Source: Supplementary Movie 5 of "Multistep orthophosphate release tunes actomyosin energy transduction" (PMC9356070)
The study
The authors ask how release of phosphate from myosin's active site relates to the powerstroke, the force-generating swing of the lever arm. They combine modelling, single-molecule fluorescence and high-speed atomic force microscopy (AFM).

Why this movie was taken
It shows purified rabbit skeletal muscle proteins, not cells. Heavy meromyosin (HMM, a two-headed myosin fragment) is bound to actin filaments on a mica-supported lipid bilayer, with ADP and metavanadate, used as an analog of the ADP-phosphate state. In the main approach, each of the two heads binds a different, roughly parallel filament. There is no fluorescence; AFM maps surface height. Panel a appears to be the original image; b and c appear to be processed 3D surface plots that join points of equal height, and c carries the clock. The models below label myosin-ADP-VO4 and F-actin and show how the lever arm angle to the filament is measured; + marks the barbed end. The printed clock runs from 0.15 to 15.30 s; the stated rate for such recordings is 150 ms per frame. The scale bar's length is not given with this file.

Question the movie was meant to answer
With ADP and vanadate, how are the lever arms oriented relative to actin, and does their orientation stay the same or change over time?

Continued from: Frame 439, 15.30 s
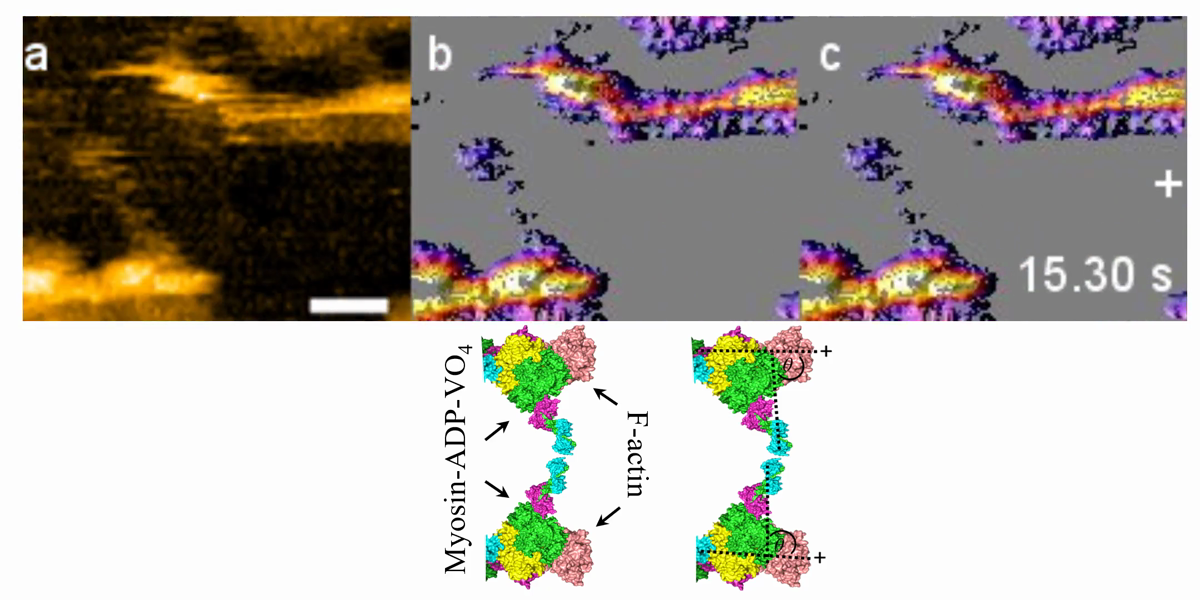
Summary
In muscle, myosin hydrolyses ATP, which primes its lever arm. The head then binds actin and swings its lever toward the barbed end; whether phosphate leaves before or after that swing is disputed. Here metavanadate replaces phosphate and should favour the primed posture. HMM heads stay on actin while their levers rock. Early on, levers on the first filament mostly stand near 83-113°, dip to 66° at 1.20 s, tilt to about 72° and 80° at 2.40 s, and at least one is back near 100° by 2.55-2.85 s. A thin, continuous bridge joins the two filaments at 4.20-4.50 s and is gone by 4.80 s. From about 5 to 13 s, up to three heads on the second filament change posture separately: the middle lever reads between about 57° and 119° while its base stays bound. Other heads appear, vanish and probably rebind. From 13.65 s both filaments are displaced, probably by the tip. One head remains measurable, leaning to about 49° at 14.85 s and standing near 90° by 15.15 s.

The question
Partly answered. Orientation is not fixed: 115 readings of the drawn axes span 47-119° with a median near 78°. The study's ADP-only recordings, measured the same way, centre near 57°, with about 93% of readings below 80°; here only about half are. So vanadate levers stand about 20° more upright on average, yet overlap widely with swung ADP levers. Changes go both ways with the base still bound: the middle lever reads 105° at 7.95 s, 74° at 9.30 s, 101° at 10.20 s, 119° at 10.65 s and 62° at 10.80 s. No marked lever makes a lasting one-way swing. This fits flexible primed levers, but equally heads moving reversibly between primed and swung postures with the analog bound. A return to upright doesn't exclude a stroke, since reversal has been reported when phosphate rebinds [PMC6748826], though that remains debated [PMC12689349]. The readings form one broad spread rather than two clear groups, AFM can't show vanadate, brief strokes could be missed at 150 ms, and on the broad middle head the drawn angle depends strongly on where the axis is placed.

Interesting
1. HMM may pull on its own levers: strands link bound heads to the other filament, and at 10.80 s and 14.25 s the lever lies close to the strand. Low confidence: middle-lever readings with a visible strand have a median near 74° against 88° without, a difference chance could produce, and at 7.05 s and 15.15 s lever and strand don't align. Test: compare single-headed S1 with HMM, and vary filament spacing.

2. Neighbouring heads hold different postures: at 8.10 s the lever nearest the barbed end is near 49°, the middle one near 119°. They could differ in nucleotide state, strain or rotation around actin's helix, and axis placement exaggerates the middle value. Low to moderate confidence. Test: measure many heads, blind to time, with labelled nucleotide to report occupancy.

3. A third-head site empties between 9.00 and 9.15 s and holds a tall knob again by 10.80 s, perhaps because HMM's partner head or tail keeps a detached head nearby. Low confidence: a different head could bind, or the tip could remove one. Test: vary HMM concentration and tapping force, and track site reuse against S1.

